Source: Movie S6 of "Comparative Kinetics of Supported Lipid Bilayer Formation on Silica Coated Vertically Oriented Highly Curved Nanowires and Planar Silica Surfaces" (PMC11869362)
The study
Cell-free work. The authors let POPC lipid vesicles (mean diameter about 118 nm) adsorb in microfluidic channels on planar silica (glass, imaged by TIRF) or on vertical light-guiding silicon nanowires coated with silica (imaged by epifluorescence), and compare how supported lipid bilayers form.

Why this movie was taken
It is a fluorescence recovery after photobleaching (FRAP) check made in separate measurements for the low-label experiment, in which a few fluorescent vesicles were adsorbed first and unlabelled vesicles were then added. Bright signal is Cy5-DOPE, a dye-labelled lipid (1% of the lipids in the fluorescent vesicles). File order points to planar silica; the matching nanowire test is Movie S5. The substrate is not labelled in the frames, and the dotted pattern leaves some doubt about it. Single greyscale panel; scale bar 20 µm; no clock, and the frame interval is not stated for this movie.

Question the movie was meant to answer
After photobleaching, does the fluorescence change over time, and what does this say about the mobility of the labelled lipids and the continuity of the lipid layer?

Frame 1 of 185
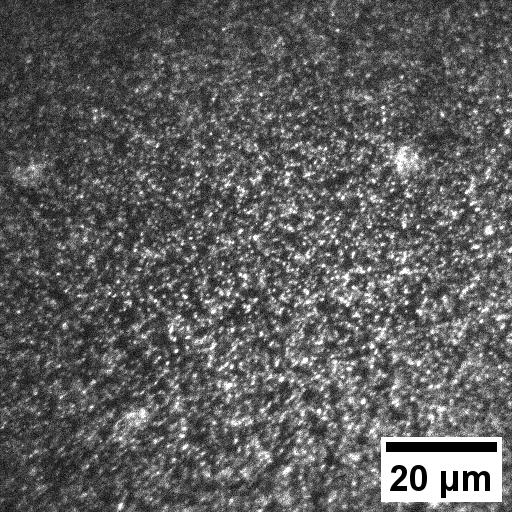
The system is a cell-free film of POPC lipid on silica, probably planar, with Cy5-DOPE as its only visible component. In other work, POPC vesicles adsorb to silica and, at high enough coverage, rupture into patches whose edges help neighbouring vesicles open until a continuous bilayer covers the surface [PMC2680641]. Here a few labelled vesicles went on first, then unlabelled ones. If all fused, Cy5-DOPE should spread through the shared sheet; a vesicle left intact should keep its roughly thousand dyes (my estimate) in one spot.

FRAP tests this: bleached lipids can be replaced only by lateral exchange with unbleached ones, so recovery needs both mobile lipids and a connected path.

At present Cy5-DOPE is spread across the whole field but unevenly, as dense fine puncta over a dimmer haze, with a few diffuse brighter patches several micrometres wide. The puncta are scattered irregularly. They lack the hexagonal lattice, with rows about 0.9 µm apart, that the nanowires give in the study's matching test, which favours planar silica. They could be unruptured vesicles, or single or clustered labelled lipids in a bilayer; a 118 nm vesicle is too small to resolve. I see no sharply bounded bleached area, so this is probably before the bleach. One frame cannot reveal mobility; the broad dimming toward the edges may be illumination.

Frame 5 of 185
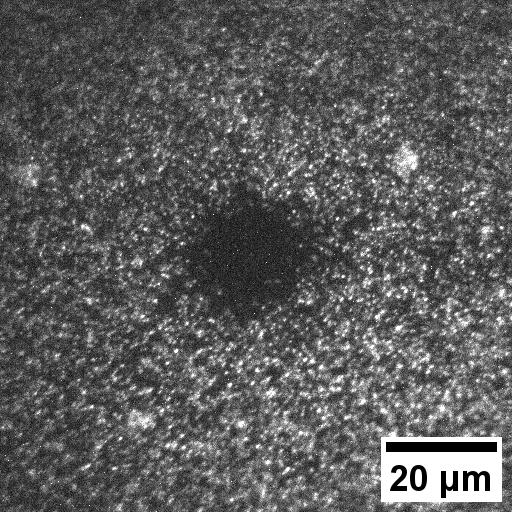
The Cy5 dyes in a region about 20 µm across have been destroyed between the last two frames, so the recovery test begins here. Bleaching ends emission but should leave the lipids in place, so the dark area is most likely film carrying dead dye rather than a hole in the membrane. Its ragged margin, with faint puncta just inside, could be unbleached Cy5-DOPE already diffusing in, or simply the fading edge of the bleaching beam.

The four frames before the bleach are already informative: most fine puncta rearrange from one frame to the next while the larger bright patches keep their positions, so the field itself is not shifting. The moving puncta are therefore not stuck vesicles; they are more probably single Cy5-DOPE molecules, or chance clusters of a few, diffusing in a fluid bilayer, although fluctuating illumination could contribute. A minority behave differently: more puncta than chance predicts, roughly 6-9 per 100 µm², hold one position through all four frames, inside the future bleach spot as well as outside it. They are probably label pinned to the surface. The patches are probably adhering lipid deposits. Refilling of the dark area will test connectivity.

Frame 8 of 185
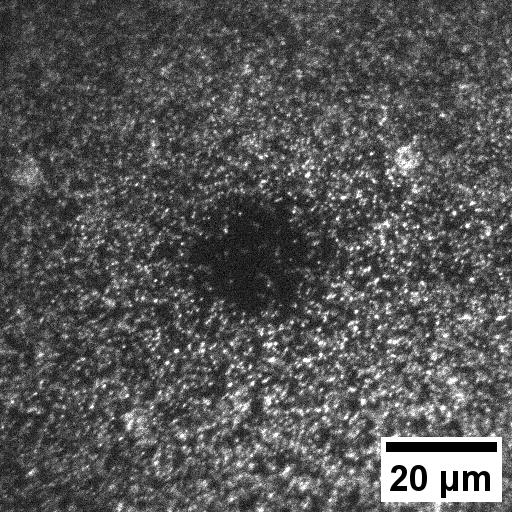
Labelled lipid is starting to return to the bleached film, the first direct sign that Cy5-DOPE can move laterally across its border. Just after the bleach the interior held almost no signal beyond camera noise. By frame 7 faint separate spots lie inside it, and by frame 8 there are more, some near the centre, while the margin has become more broken and its outline keeps changing. Most of the area is still dark, so recovery has only begun.

Sparse arrivals fit individual unbleached lipids, or small groups of them, wandering in by Brownian motion while bleached ones wander out. Most surrounding puncta also continue to reshuffle, while the pinned minority outside the spot stay put. Inside the spot puncta that hold their place are now nearly absent, as expected if the bleach destroyed pinned label that cannot be replaced by diffusion. I cannot follow any one spot between frames, so the paths are inferred. Some Cy5 may instead be reviving from a reversible dark state, which would brighten the interior evenly; filling from the rim inward would favour diffusion through connected bilayer.

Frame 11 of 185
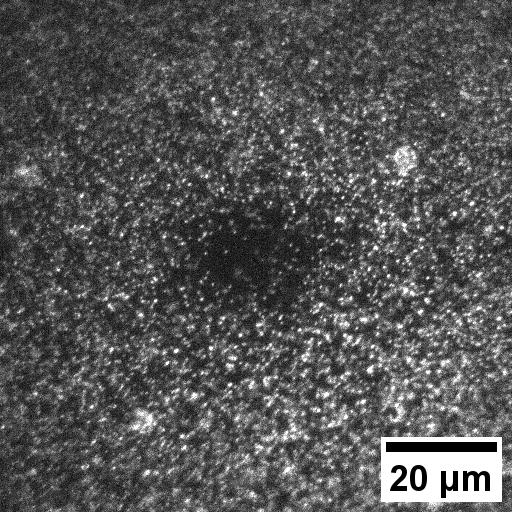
Unbleached Cy5-DOPE is working its way into the bleached film from the rim, the pattern expected if lipids diffuse through a bilayer continuous across the border. Separate puncta now fill a broad band inside the former margin, on the upper and lower sides in particular, while the core holds only a few faint ones. The sharp edge has become a gradient and the darkest area has shrunk. Dyes reviving from a dark state should brighten the core as much as the rim, so that explanation weakens, though it could still account for a few central spots.

Random walks probably explain the slow filling of the core: the time needed grows with the square of the distance. Without a frame interval I cannot give a diffusion coefficient.

The larger bright patches stay in place, but their internal texture changes between frames. They are thus probably anchored membrane structures whose labelled lipids still move, rather than rigid deposits.

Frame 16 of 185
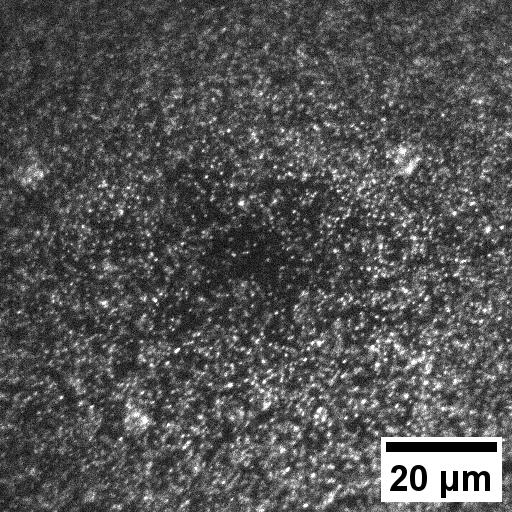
The deficit of live Cy5-DOPE is spreading and becoming shallower, as expected when bleached and unbleached lipids trade places in a continuous fluid film. The nearly empty core has shrunk from about 20 µm to perhaps 10-15 µm across and holds a few separate puncta. At the same time, the film just beyond it, particularly above and below, has become sparser than at frame 11, so live dyes have probably moved inward while dead ones moved out. Dyes reviving in place would not thin out the surroundings, which weakens that explanation further, although ordinary imaging bleach could add some general dimming.

The core's outline changes irregularly between frames, probably because so few labelled lipids cross it that chance arrivals and departures show. No persistent barrier is evident, but the core is not yet refilled, so the immobile fraction remains unknown. The larger patches stay anchored while their texture keeps changing.

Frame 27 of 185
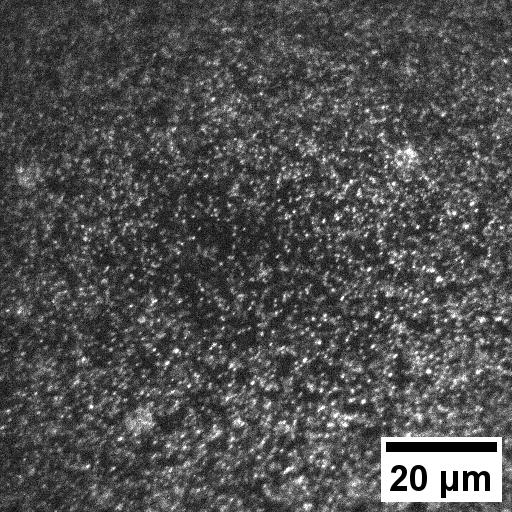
Live Cy5-DOPE has now reached the middle of the bleached film, and the deficit has become broader and shallower. At frame 16 the core was still nearly empty; it now holds scattered puncta throughout, its dark remnants are small and change shape from frame to frame, and no edge can be drawn around it. The centre therefore connects to the surrounding bilayer, with no sign of a persistent barrier. Even so it carries only about a third of its signal before the bleach, or about half the level that distant film of the same initial brightness has kept, so recovery is far from complete.

The film well outside the original spot, especially below and toward the lower right, has thinned into more separate puncta. Outward mixing of bleached lipids does this near the spot. Imaging bleach must also contribute: mixing alone would conserve the live dye, yet the whole-field signal has fallen by about a sixth since just after the bleach.

Change per frame is now slower than just after the bleach, as diffusion predicts once the gradient flattens. Puncta stand out individually where live dye is scarce and merge into mottled texture where it is dense, which supports single labelled lipids or small groups.

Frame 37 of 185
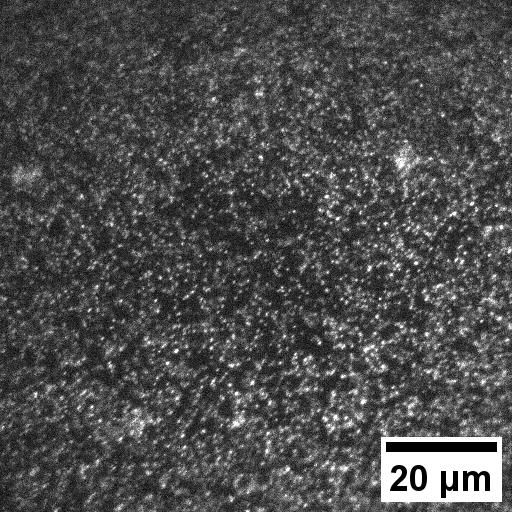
The core stops gaining signal in this interval: live Cy5-DOPE levels off at about 40% of its amount before the bleach, because lipids still diffusing in are now offset by dye being lost everywhere. The deficit is a broad dip that merges into its surroundings. Puncta populate the former core throughout. The small dark gaps between them open and close at different places from frame to frame, so they are probably chance gaps among few labelled lipids rather than fixed defects in the bilayer.

The gap between centre and surroundings is closing from both sides, because the film toward the lower right has also become sparser and dimmer. Outward-moving bleached lipids would do this, but continued imaging bleach adds to it, since even the far film has lost signal. The centre therefore cannot regain its original brightness even with every lipid mobile, and that shortfall should not be read as an immobile fraction; the fairer test is whether centre and surroundings become equal. They are not yet: the centre holds about 60% of the level of distant film that started equally bright.

The anchored patches keep their places while their texture still changes, consistent with mobile lipids within them.

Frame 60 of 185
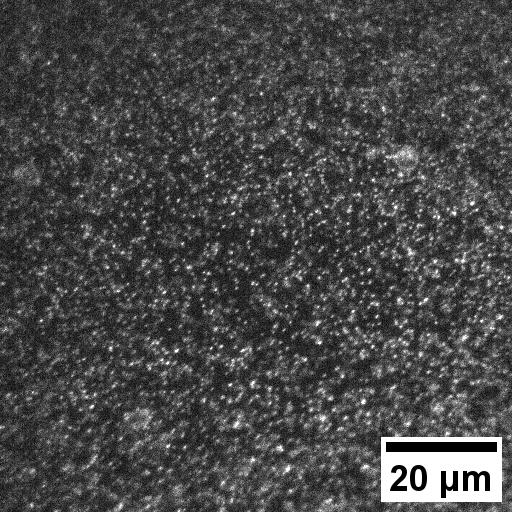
Exchange between the bleached film and its surroundings continues, but slowly. A ragged, sparse area still showed near the centre at frames 45 and 52; by frame 60 puncta fill it with only small gaps, yet it is not level with the film around it. The core holds about 60% of the signal of distant film that began equally bright, hardly more than at frame 37. This is the slow tail of diffusion, when little gradient is left to drive net movement.

The core itself no longer brightens; it stays near 40% of its original signal while the surroundings fall. The film to the lower right has thinned from crowded mottling to more separate puncta. Mixing only redistributes live dye, so the fall in whole-field signal, from about 84% of the starting value just after the bleach to about 62% now, is mostly imaging bleach. Brightly lit film has lost about 40% and dim film near the edge less than 20%, as light-driven loss predicts. The anchored patches fade roughly in step with the film, as patches exchanging lipids with it would.

Most puncta still reshuffle, so most visible label remains mobile. A minority, several per 100 µm², keep fixed places outside the bleached spot but not in its core.

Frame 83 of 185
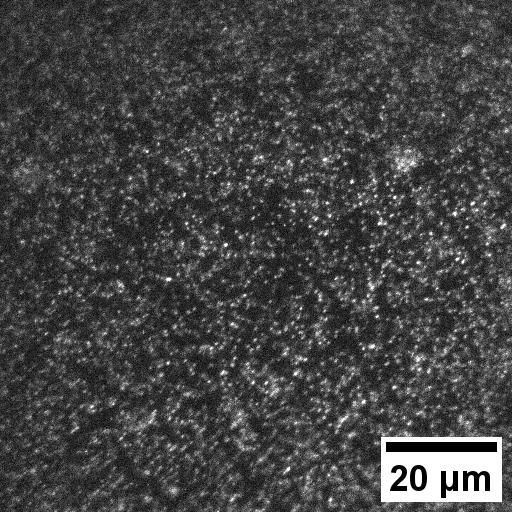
The bleached film gains little more relative to its surroundings: the core sits at about two thirds of the level of distant film that started equally bright. Gaps several micrometres wide open around the centre at frames 75 and 79 and have a different shape by frame 83, so they probably reflect chance thinning of scarce, mobile labels rather than holes in the bilayer. The core still tends to be sparser than the film toward the lower right.

The main change is loss of live dye. Whole-field signal falls by about a tenth in this interval, core included, and it falls steadily, which points to imaging bleach rather than outward mixing.

The lower-left patch hardly stands out at frames 79 and 83, while the upper-right one persists with changing texture. With so few live dyes in a patch, a dip this brief is within chance and does not show that the structure is gone.

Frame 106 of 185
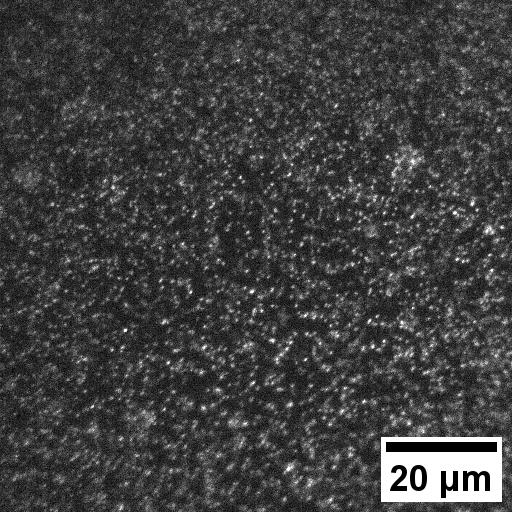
The film is approaching its mixed state: Cy5-DOPE still moves throughout, but little net exchange is left between the former bleached core and its surroundings. Small gaps near the centre keep changing shape and place, as expected for sparse random walkers. The core now holds roughly 70-80% of the level of distant film that started equally bright. Whole-field signal has dropped by a further 12% or so, so the levelling comes from the surroundings losing dye while the core holds roughly steady. With so little gradient left, imaging bleach is the likelier cause of that loss.

The lower-left patch, faint at frame 83, is distinct at frames 87, 95, 102 and 106 in the same place, so the structure persists. Its swings are small enough to be chance variation among few dyes. Its texture changes as fast as that of the plain film, which is the better sign that label moves through it. The upper-right patch likewise stays anchored, at about two and a half times the film's brightness, while its texture changes.

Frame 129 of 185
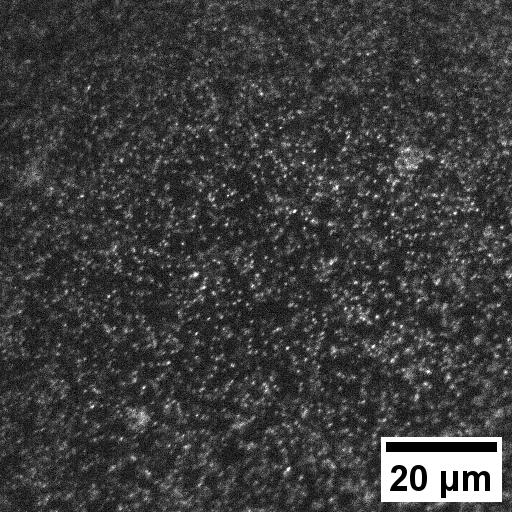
The film's distribution shows little further change: Cy5-DOPE keeps moving, and the bleached area is now hard to tell by eye from ordinary unevenness in the label. On average the former core is about four fifths as bright as distant film that started equal. Gaps around it still shift from frame to frame, and by frame 129 similar gaps lie well below it and to its left. The right side remains somewhat denser. The remaining difference probably reflects uneven illumination, which bleaches brightly lit film faster, plus a broad remnant of the deficit.

What does change is the amount of live dye: whole-field signal falls by about another eighth, at the same steady rate per frame as before, so imaging bleach is continuing.

The lower-left patch stays in place while its label fluctuates: a few bright spots appear in it at frame 114, are gone by 117, and the patch is clear again by 121. Lipids passing through an anchored structure would do this, although dye blinking or chance among few dyes could too. The upper-right patch also persists with changing texture.

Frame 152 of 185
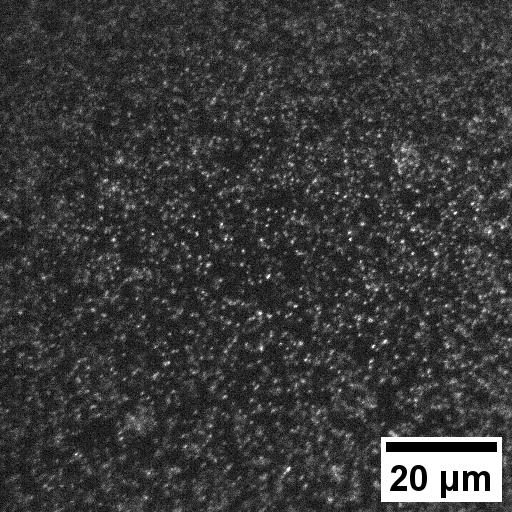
The bilayer stays near its mixed state: most Cy5-DOPE keeps moving, and no net refilling of the bleached area can be seen. Gaps around the former core and below it change shape from frame to frame, and the right side remains slightly denser. Whole-field signal falls by about another tenth, in line with steady imaging bleach.

One bright punctum near the bottom, well outside the bleached spot, holds its position while its neighbours reshuffle; at frame 144 a second spot passes beside it for a single frame, probably a mobile lipid. It is only the most obvious of hundreds of fixed puncta, which stand out when many frames are averaged. They lie across the film but are missing within about 5 µm of the bleach centre, so they are immobile label that was bleached there and not replaced. Most are little brighter than moving puncta, so they are more likely one or a few lipids pinned at surface defects than intact vesicles with a thousand dyes.

Inside the former bleached spot, about 7 µm from its centre, a patch some 2 µm wide has become two to three times brighter than the film around it while the film fades. Live lipid has probably collected there, though a late-arriving deposit is possible. The upper-right and lower-left patches persist.

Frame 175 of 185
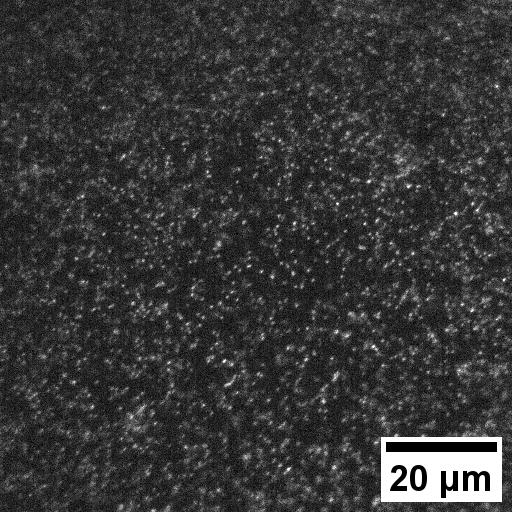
The bilayer remains close to its mixed state: Cy5-DOPE keeps rearranging, with no net refilling of the bleached area. Gaps around the former core still change shape, and similar gaps lie well outside it. Toward the lower right, a cluster of puncta several micrometres wide stands out at frames 166-167 and has dispersed by 171. So brief a crowd is probably chance crowding of mobile lipids, unlike the anchored patches that return in the same place.

The upper-right patch stays at about two and a half times the brightness of the film; it looks weak at 171 and 175 in single frames, but only within its usual scatter. The lower-left one remains recognisable. The small patch inside the former bleached spot has brightened further relative to the film, to about three times by frames 171-175, which fits continued collection of live lipid.

The bright punctum near the bottom is still in place, as are many of the fixed puncta, so the pinned minority persists while their dyes slowly bleach. Whole-field signal has dropped by about another 12%, so the sparser label on the right is part of a general loss through imaging bleach.

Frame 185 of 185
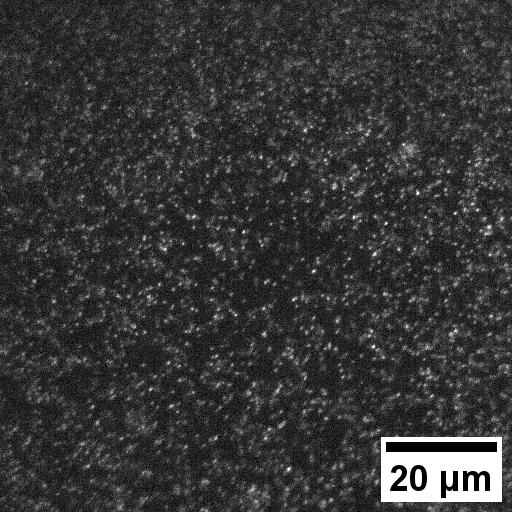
The bilayer ends the movie close to its mixed state: Cy5-DOPE still rearranges between frames, with no net refilling of the former bleached core. Gaps there keep changing shape and resemble others well outside it, so no lasting barrier or sharply bounded bleached disc remains. On average the core is still about two thirds as bright as distant film that started equal, and the whole field is down to about a third of its starting signal.

The upper-right patch is distinct at 178-180 and at 185, and the lower-left patch is faint at the end; both are within their earlier swings. The small patch inside the former bleached spot ends about three times brighter than the film around it. The bright punctum near the bottom has still not moved.

Overall, inward filling, thinning outside and reshuffling puncta show mostly mobile labelled lipid in a laterally connected bilayer. A pinned minority, fixed outside the bleached core and absent inside it, carries only about 5% of the signal, too little to explain the core's remaining deficit; uneven imaging bleach is the likelier main cause. The irregular puncta, without a lattice, indicate planar silica rather than a nanowire array. Imaging bleach prevents an exact mobile fraction, the unknown frame interval prevents a diffusion coefficient per second, and submicroscopic defects remain possible.

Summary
The system is a cell-free POPC film on silica, probably a supported bilayer, in which sparse Cy5-DOPE reports where labelled lipid is and whether it moves. Before the bleach (frames 1-4), most puncta rearranged over the whole field, as diffusing single lipids or small groups would, while a minority held still. Between frames 4 and 5, dyes in a spot about 20 µm across were destroyed. Live label reappeared inside by frames 7-8, filled a rim band by frame 11 while the core stayed dark, and reached the centre by frame 27. The surroundings thinned meanwhile, as expected if bleached lipids moved outward. The core levelled off near 40% of its original signal by frames 32-60, then faded with the rest of the field. Whole-field signal fell steadily by about 0.5% per frame, to about a third of its starting value, and faster where illumination was brighter, which points to imaging bleach. No clock or frame interval is given, so these are frame numbers, not times.

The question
Fluorescence does change: the bleached spot refills from the rim inward (frames 8, 11, 16, 27). Compared with distant film that started equally bright, the core reaches about half by frame 27, 60% by frames 37-60 and roughly 65-85% from frame 100 onward, with no further trend. Most visible Cy5-DOPE is therefore mobile, and the layer is connected across the bleach border at the micrometre scale. The inward order and the thinner surroundings argue against dye reviving in place. A simple diffusion model fits the early spread at about 2 µm² per frame. A lipid dye in another supported bilayer gave about 2-3 µm²/s [PMC4704007], so the interval may be near a second, but that is a guess. The study's nanowire test and a planar film with denser label level off at about 70% of their surroundings too. Faster imaging bleach in the bright middle of the field probably explains much of this, so incomplete return cannot be read as an immobile fraction. Nanoscale holes, and unlabelled lipid in intact vesicles, would be missed. The puncta show no trace of the nanowire lattice, so the substrate is almost certainly planar silica.

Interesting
1. A pinned minority exists. About 500 fixed puncta, roughly 7 per 100 µm², keep their places throughout and carry about 5% of the signal away from the spot. They are absent within about 5 µm of the bleach centre, so label bleached there was not replaced. I am confident they are immobile. Most are little brighter than moving puncta, which favours one or a few lipids held at surface defects over intact vesicles; a few bright ones, such as one near the bottom, could be vesicles or contaminants. A content dye in the vesicles, plus lipid-free control imaging, would help.

2. Bright patches about 4-5 µm wide hold two to three times the film's signal and keep their places, while their texture changes as fast as the film's. They are probably anchored membrane, perhaps an extra layer, with mobile lipids. A fixed optical pattern is unlikely, because another planar movie from the study shares a faint interference ring with this one but not the patches. A smaller patch inside the bleached spot grows to about three times the film's brightness by the end, as if live lipid collects there; a late deposit is possible. Bleaching one patch would test exchange.

3. Puncta separate as live dye becomes scarce, suggesting single Cy5-DOPE molecules. Confidence is moderate. One-step bleaching and faster tracking would test this and give diffusion coefficients directly, revealing any slow subpopulation.

